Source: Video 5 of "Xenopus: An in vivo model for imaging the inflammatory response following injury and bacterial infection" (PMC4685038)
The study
The authors use transgenic Xenopus laevis larvae with fluorescent myeloid (innate immune) cells, and film by confocal time-lapse how these cells look and move in living, anaesthetised tadpoles, in intact tissue and after sterile or infected wounds.

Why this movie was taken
It is part of the basic description of myeloid cell types in larvae; the caption mentions no wound or infection. It shows the ventral fin of an mpeg1:GFP larva. GFP (green) is driven by the zebrafish mpeg1 promoter, which is expressed mainly in macrophage lineages, so green marks macrophage-like cells. Grey is transmitted light, showing the surrounding fin tissue. Single panel: the two channels merged. Video 4 is the same recording in transmitted light only, described as a 30 min time-lapse. Frame interval and exact larval stage are not stated for this movie (tadpoles in the study were stage 46–50). Scale bar 20 µm.

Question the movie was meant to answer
What shape do the GFP-labelled cells have, how does it change over time, and how do they move within the fin tissue?

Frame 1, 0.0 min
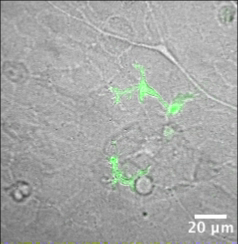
The GFP-positive cells are macrophage-lineage cells stationed in the ventral fin, a thin fold in which two epidermal sheets enclose a matrix-rich core with scattered mesenchymal cells, nerves and vessels. From other work, skin-resident macrophages survey their tissue with moving dendrites and migrate through it (zebrafish Langerhans cells, PMC12516128), generally by extending actin-driven processes and pulling the body after one of them by adhesion and contraction. With no wound or infection described, the movie should probe this baseline: whether the cells probe in place, migrate, or both.

At the start they are strongly branched, a shape that suits surveillance. The upper labelled assembly spans roughly 55 µm, its angular body sending out arms with frayed tips, and one arm runs to a dense, bright swelling. That swelling could be the same cell's main body or a second macrophage in contact; later movement may decide. Below, another macrophage bends into an L and abuts or overlaps a rounded, GFP-negative cell about 11 µm across; a single merged view cannot show that they touch in depth, and even contact would not show engulfment. A small, weakly labelled rounded body lies between them, perhaps a macrophage partly out of focus or a fragment. The long, thin unlabelled process above, with its triangular swelling, is probably a mesenchymal cell or nerve, and gives a landmark inside the fin for judging migration.

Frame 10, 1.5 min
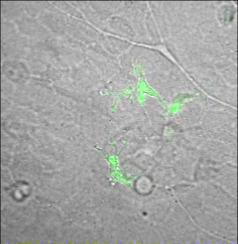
The macrophages are probing in place: they rebuild their processes within about a minute, while their main bodies barely shift against the unlabelled process above. In the upper macrophage, the frayed arm pointing away from the bright swelling resolves into two finer branches, each reaching roughly 5 µm farther. That pace of a few micrometres per minute fits actin polymerisation pushing out the tips, probably with disassembly and contraction clearing the material between them. The bright swelling holds still, so whether it is a second cell remains open.

The lower macrophage redistributes its protrusions. It withdraws the arm that lay along the rounded, GFP-negative cell, leaving only a faint strand, and most side spikes shorten. At its opposite end, small labelled tips appear, followed by a thin process. The rounded cell stays unmoved and outside it, so this looks more like contact and partial release than engulfment. The shift could precede crawling away, but the body has not yet followed.

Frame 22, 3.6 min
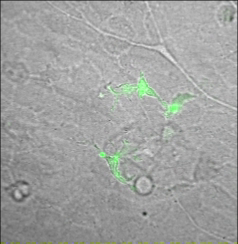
The macrophages are moving cytoplasm from some processes into others while their bodies stay roughly in place. The lower macrophage divides its bright end in two from about 2.5 min. One part rounds into a dense bead and travels several micrometres outward along a thin process, still joined by a narrow neck; the other feeds a faint, fan-like spread of new tips. The bead is probably cytoplasm or organelles pushed forward by contraction, though a fragment about to detach is possible. The body smooths into a taut curve, suggesting tension. The strand beside the rounded, GFP-negative cell shortens only after 2.9 min, and a small labelled foot still touches that cell, so the earlier "partial release" was premature.

The upper macrophage retracts its fin-ward arm toward the unlabelled process by about 7 µm and shortens the opposite lobe. Its side arm thins around 2.5 min, then refills and broadens, consistent with redirected cytoplasm. The bright swelling sprouts small tips of its own, which hints at a second cell without proving it.

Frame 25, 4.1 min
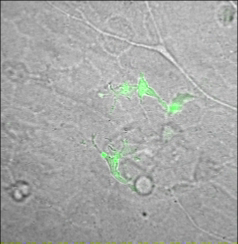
The macrophages keep probing in place, lengthening fine processes while gathering cytoplasm into compact nodes. All the change appears after 3.9 min; the preceding near-identical images suggest sparse sampling, so this need not be a sudden burst of motility.

In the lower macrophage, the thin process beyond the bead reaches about 6 µm farther and curves at its tip, while the bead shifts slightly back toward the body and becomes less round. Its continued attachment weakens the idea of a detaching fragment and favours mobile cytoplasm within a process. Short, wavy protrusions appear beside it, while the foot still touches the rounded, GFP-negative cell.

The upper macrophage's side arm condenses into a bright node with a narrow neck, and its hooked branch thins, probably as contraction draws cytoplasm inward. The bright swelling loses its small tips, while the strand joining it to the main body looks smoother and more continuous. This weakens the earlier hint of a second cell, without excluding close contact.

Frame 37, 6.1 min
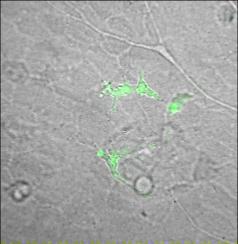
The upper macrophage lets go of the bright swelling and moves its mass the other way. Between 4.7 and 5.1 min its main body narrows while the side node fills, suggesting contraction drives cytoplasm through their pale, narrow neck. The connecting arm holds until 5.4 min, then ends in a free tip by 5.8 min, leaving a gap of about 7 µm. The swelling keeps its shape and position, so it is probably a separate macrophage, and the continuous cell favoured earlier now looks less likely; a link outside the focal plane remains possible. At the opposite end the frayed arm thickens into ruffled tips. This front-rear asymmetry could begin crawling: the centre of its label has shifted about 5 µm since the start.

The lower macrophage exchanges its curved process for a straighter one. As the bead rounds up again, the curved tip shrinks, but by 5.6 min a fine strand runs from the bead out to a small tip that had looked isolated, so probing on this side continues. Its body thins towards the GFP-negative cell, and its foot extends about 8 µm along that cell's outline without enclosing it: possible renewed contact, but not engulfment. A small labelled spot also appears towards the weakly labelled body, possibly the tip of a new process. The centre of its label has already moved about 10 µm toward the bead.

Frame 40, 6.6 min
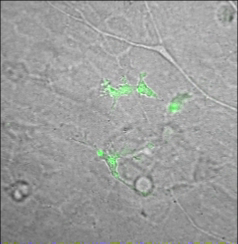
The upper macrophage shifts cytoplasm into the base of its frayed arm, strengthening the asymmetry that could begin crawling, although in this half minute the centre of its label moves only about 1 µm. The arm's ragged end reorganises into several short, roughly parallel fingers, probably actin-supported, while the long branch pointing toward the lower macrophage thins and dims, as expected if it is emptying. Other tips become exploratory: the small spike on the same lobe widens into a ruffled tuft, and the fin-ward arm ends in a bent foot. The two main lobes stay put, joined only by a pale neck. The gap to the bright swelling persists, supporting two separate macrophages.

The lower macrophage's foot creeps about 2 µm farther along the outline of the rounded, GFP-negative cell without enclosing it. Its bead stays attached, and the fine strand beyond it lengthens outward, so this end keeps exploring while the bead hardly moves. A labelled patch near the isolated spot also sharpens, making a thin or partly out-of-focus process more plausible, though no continuous link is visible.

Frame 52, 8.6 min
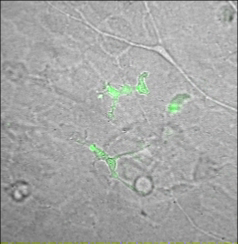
Both macrophages keep redeploying membrane and cytoplasm among their arms, and the lower one now comes closest to advancing. Its bead moves about 5 µm farther outward while the narrow neck behind it fills into a broad, labelled arm, and small tips appear beyond. Cytoplasm is probably flowing in behind the bead, which argues further against a detaching fragment. The body becomes slimmer but stays near its old site, and the foot fades from the far margin of the GFP-negative cell, leaving a strand still touching it. A thin process toward the formerly isolated spot now runs continuously from the body, supporting the idea that the spot was its tip.

The upper macrophage withdraws its corner facing the bright swelling by about 5 µm, widening the gap, as its fin-ward arm thickens. Its frayed fingers lengthen until about 7.6 min, then collapse into a knob; the neighbouring tuft also disappears. The branch toward the lower macrophage extends about 5 µm and then thickens, so my earlier reading that it was emptying described only a passing phase.

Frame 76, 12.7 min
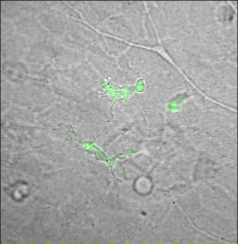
The lower macrophage now pulls away from the GFP-negative cell and shifts toward its opposite arm, the clearest polarisation so far. Between about 10.0 and 11.4 min its foot retracts, ending roughly 8 µm short of that cell, which is still round and in place, so no engulfment took place. Whether the two truly touched is open: by about 10 min the fin's inner network of processes and strands has slid about 1 µm past the rounded cell, which therefore may lie in another layer, perhaps the epidermis. The swelling body cytoplasm spreads into a flattened sheet behind the bead, which advances about 3 µm, while the forward process lengthens and bends. Trailing contraction and weakening adhesion probably feed this front. The side process shortens and thickens from its tip. The junction of the arms barely moves in this interval, but the cell has vacated most of its original L, and the centre of its label now lies about 19 µm from where it began: slow relocation by emptying and filling arms.

The upper macrophage rounds its fin-ward arm into a compact knob, and the middle node fills late. At the opposite end, the collapsed fingers regrow by 10.7 min. The branch toward the lower macrophage drains into its base, then persists as a thin probe, so emptying a process need not eliminate it. The separate bright macrophage changes little.

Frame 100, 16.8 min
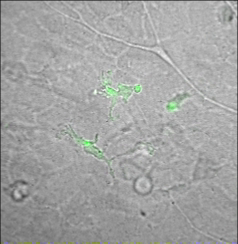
The lower macrophage empties its rear junction toward the bead, the strongest sign of crawling so far. The junction holds until about 16.3 min, but by 16.8 min only thin strands remain there. A dark spot inside it, perhaps a vacuole, jumps about 10 µm forward into the body within that half minute, nearly 20 µm/min and far faster than any shift of the cell as a whole, consistent with contraction driving cytoplasm and organelles ahead. The bead itself barely advances, so the cell body is catching up with a nearly stationary front, and the centre of the label moves about 7 µm forward since 12.7 min. The forward process splays into several tips, and a new spike rises beside the bead. The side arm thins, then extends roughly 11 µm to end in a frayed tip, so the cell still explores away from its apparent front.

The upper macrophage steadily shrinks and rounds its fin-ward knob while its middle node flattens into a sheet, probably by reabsorbing the knob's cytoplasm. Its opposite fingers extend about 5 µm late, and the thin probe develops a hooked foot by 14.7 min. The separate bright macrophage stays put.

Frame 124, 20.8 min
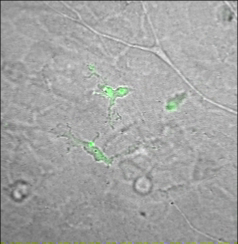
The lower macrophage reverses its apparent advance, so the crawling I favoured at 16.8 min now looks like another shift of cytoplasm between arms. Its trailing strand shortens until about 18.8 min, but cytoplasm then refills the emptied rear junction and broadens it by 20.2 min. The dark inclusion follows the same course: it first runs another 6 µm or so toward the bead by 17.3 min, then slips back several micrometres as the rear refills. The bead shrinks and slips 2–3 µm back toward the body, while the forward process thins to a spray of fine tips. Contraction probably drew in the rear strand, but without firm front adhesion the body was not pulled onward. The centre of the label falls back about 6 µm, losing nearly all the gain since 12.7 min yet still lying about 20 µm from its starting place. The side arm persists as a thin, beaded process, and the spike beside the bead lengthens.

The upper macrophage absorbs its knob into the middle node by 18.1 min, and the node then condenses into a bright lobe: the cytoplasm is recovered, not shed. Its fingers give way by 18.8 min to one thin, branched arm reaching away from that lobe, and its probe toward the lower macrophage extends about 5 µm late. Losing the knob moves the centre of its label about 4 µm, so it relocates by absorbing one lobe while others stay put.

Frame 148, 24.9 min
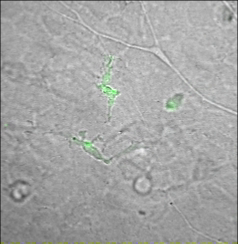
The upper macrophage swaps its direction of exploration and then pours cytoplasm into the new arm. A fresh branch sprouts near the base of the old arm at 21.5 min and lengthens as the old one fades; by 22.9 min it alone remains, its tip meeting, in this view, the fine strands below the unlabelled process. Its base fills at about 24.2 min, and by 24.9 min the bright lobe has shrunk back by roughly 6 µm, so contraction there probably feeds the arm. The cell now lies along one axis, its probe toward the lower macrophage slightly shorter, but a polarised shape is not yet migration.

The lower macrophage slims its body and rear junction, gathering cytoplasm around and beyond the bead. Its dark inclusion moves forward again, reaching the bead by about 22.4 min, and what is probably the same inclusion emerges ahead of it and lies nearly 10 µm beyond it at 24.9 min, as a dense node near the base of the forward process. Organelles are therefore probably entering the front before the body moves. The forward spray gives way to one long, thin process with small tufts beside it, and the side arm loses its frayed end. The separate macrophage is now clearly rounder, but this is gradual: it has shortened from about 20 µm at the start to about 14 µm, its tail drawn in.

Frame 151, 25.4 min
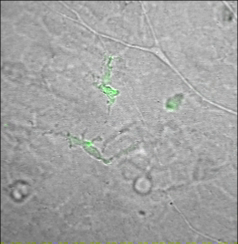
The lower macrophage converts its narrow forward process into a broader, labelled front, probably as actin spreads the membrane and cytoplasm flows in from behind. In the half minute between images the front reaches about 5 µm farther and ends in several short spikes. The dense node moves with it by a similar distance and now lies at the leading edge, so its contents are carried forward with the sheet instead of dispersing. The neighbouring tuft collapses to a thin spike while the other curls into a hook, so protrusion is becoming concentrated at one end. The rear junction and side arm stay in place, so this is extension without body advance.

The upper macrophage withdraws its probe toward the lower cell by roughly 4–5 µm and its base becomes more compact, while small ruffles appear beside its waist and a side tip grows at the end of the new arm. Its main lobe holds still, so the elongated shape has not become migration.

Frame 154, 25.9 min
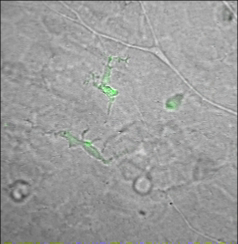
Both macrophages turn small tips into exploratory branches while their bodies stay anchored. In the upper macrophage, the side tip at the end of the new arm grows about 5–6 µm sideways and forks, while the tip on the opposite side of that end disappears. The ruffles beside its waist become a branched process reaching a similar distance, so those ruffles were probably sites of actin assembly. Its probe toward the lower cell refills along its length as its base slims, suggesting that cytoplasm is moving back into a process that had just been withdrawing.

The lower macrophage carries its sheet-like front about 5 µm farther in this half minute, close to 10 µm/min, and gathers several spikes into one leading lobe that still holds the dark inclusion. Its side arm, steady until now, dims and loses about 6 µm of label at its end, which fits retraction, though a focus change could contribute. The spike beside the bead lengthens and bends, and the hook opens into a thin process. The rear junction still holds, so this cell is polarising again without crawling.

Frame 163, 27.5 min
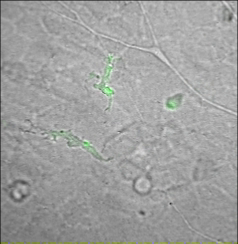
The lower macrophage is now both extending its front and withdrawing its rear, the most coherent polarisation since its failed advance at 16.8 min. Its sheet-like front creeps about 6–7 µm farther and frays into tufts, with fine branched processes beyond, while the spike and hook beside the bead disappear. The side arm shrinks to a short curved stub by 27.5 min, confirming the retraction suspected earlier, and the rear junction narrows and draws in by roughly 3 µm. Contraction and loosening adhesion at the rear probably supply the front, but the bright bead stays put, so this could be early crawling or another reversible shift.

The upper macrophage abandons its newest branches: the forked side tip loses about 5–6 µm, mostly around 26.9 min, and the waist process thins until its outer part looks nearly disconnected. The main lobe compacts as the long arm keeps its label and grows small terminal tips. Its probe toward the lower cell shortens, then forms a hooked foot. The separate macrophage holds its shape.

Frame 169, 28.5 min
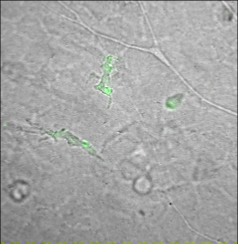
The lower macrophage keeps drawing in its rear, but its front does not advance to match, so this is shortening rather than established crawling. Its curved rear stub is lost by 28.0 min and the tail then tapers to a point, a total loss of roughly 6 µm, probably through contraction and adhesion release. The bright bead holds its place, and the labelled front gains only about 2 µm. The front sheet narrows and its label condenses, while the loops ahead of it give way to straighter, nearly parallel processes. A small, faint GFP-positive spot lies beyond them; it has been there since the first minutes, long before this cell reached so far, so it probably belongs to something else, perhaps another macrophage.

The upper macrophage moves cytoplasm into the outer half of its long arm, which swells by 28.0 min and puts out short spikes, then a ragged crown of tips. The arm's middle becomes paler and the main lobe more angular, consistent with outward flow, yet the lobe stays anchored. Its probe toward the lower cell loses its hooked foot by 28.5 min. The separate macrophage is unchanged.

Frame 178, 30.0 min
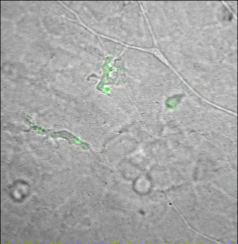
The lower macrophage now takes what looks like a true crawling step: front, body and rear all shift the same way. Its labelled front moves about 8 µm farther, the bright bead that had held its place follows by roughly 4–5 µm, mostly before 29.5 min, and the tapered tail draws in by about 6 µm to a blunt end. New adhesion at the front probably let contraction pull the body forward, so the shortening at 28.5 min may have been the prelude. Side processes left beneath the front thin rather than travel with it. Another reversal is still possible.

The upper macrophage stays anchored and turns its probing sideways. It withdraws its probe toward the lower cell by about 7 µm, mainly by 29.5 min, while fine branches grow from its waist and outer arm toward the separate macrophage. By 30.0 min they curve around a clear patch, perhaps meeting branches or a ruffle; no engulfed particle is evident. The opposite waist process sharpens into a continuous hook, so it had not detached.

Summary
The mpeg1:GFP macrophages survey the fin by remodelling processes, presumably through actin assembly, contraction and changing adhesion. At 0 min both main cells are branched, and the lower one abuts or overlaps a rounded GFP-negative cell. The upper cell separates from a bright neighbour by 5.8 min, supporting two cells. The lower one extends a foot along the rounded cell's outline by 6.1 min and withdraws it by 11.4 min; nothing is engulfed. It moves cytoplasm forward by 16.8 min, refills its rear by 20.2 min, then shifts front, body and rear together between 28.5 and 30.0 min. The upper cell absorbs one lobe by 18.1 min and fills a new arm by about 24 min.

Relative to landmarks inside the fin, the centre of the lower cell's label has shifted roughly 40 µm and the upper's about 20 µm, although much of each step looked like probing in place. The third cell stays put while its tail shortens gradually, from about 20 to 13 µm overall. Label fades strongly in all three cells, including this stationary one, probably by bleaching, so dimming alone is weak evidence of retraction.

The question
The labelled cells are irregular and branched, with lobes, sheets, beads and thin probes. They change outline within each half-minute between images. The lower cell goes from an L shape at 0 min to an elongated form at 16.8 and 30.0 min; the upper goes from arms spread sideways to a new axis at 25.4 min. They move intermittently: the lower cell's label centre covers about 2.3 µm/min along its path but only 1.3 µm/min net, because it gains about 7 µm by 16.8 min and gives most of it back by 20.8 min. Zebrafish macrophages also pass between star-like, amoeboid and elongated shapes within 30 min, at about 2.4 µm/min and without a set direction (PMC8115330). The movie answers shape and shape change clearly, but movement only partly, because it follows three cells in one plane and cannot show their paths in depth.

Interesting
First, cytoplasm and organelles move faster than the cells. The upper cell passes cytoplasm through pale, narrow necks (4.7–6.1 and 16.8–20 min). In the lower cell a dark inclusion jumps 10 µm forward between 16.3 and 16.8 min, slips back by 20 min, and probably reappears at the leading front from 24.9 min. This could let a macrophage pass through tight matrix without moving as one unit. I am confident of the redistribution, not its mechanism; nuclear, organelle and actin reporters with myosin inhibition would test it.

Second, the lower macrophage may not have touched the rounded cell at all. The inner strands and processes slide about 4 µm past that cell during the movie, while two other rounded cells stay with it, so it probably lies in a different layer, perhaps the epidermis. The foot following its outline still hints at contact, and inspection for "eat me" signals remains a guess; three-dimensional imaging with an epidermal marker, then an annexin V reporter, would test both.

Third, the upper cell's new arm meets fine strands attached to the unlabelled process from about 23 min onward. The strands could guide it or be its target, but one overlap may be chance. Neural and mesenchymal reporters, many tracked cells and strand ablation would distinguish these.

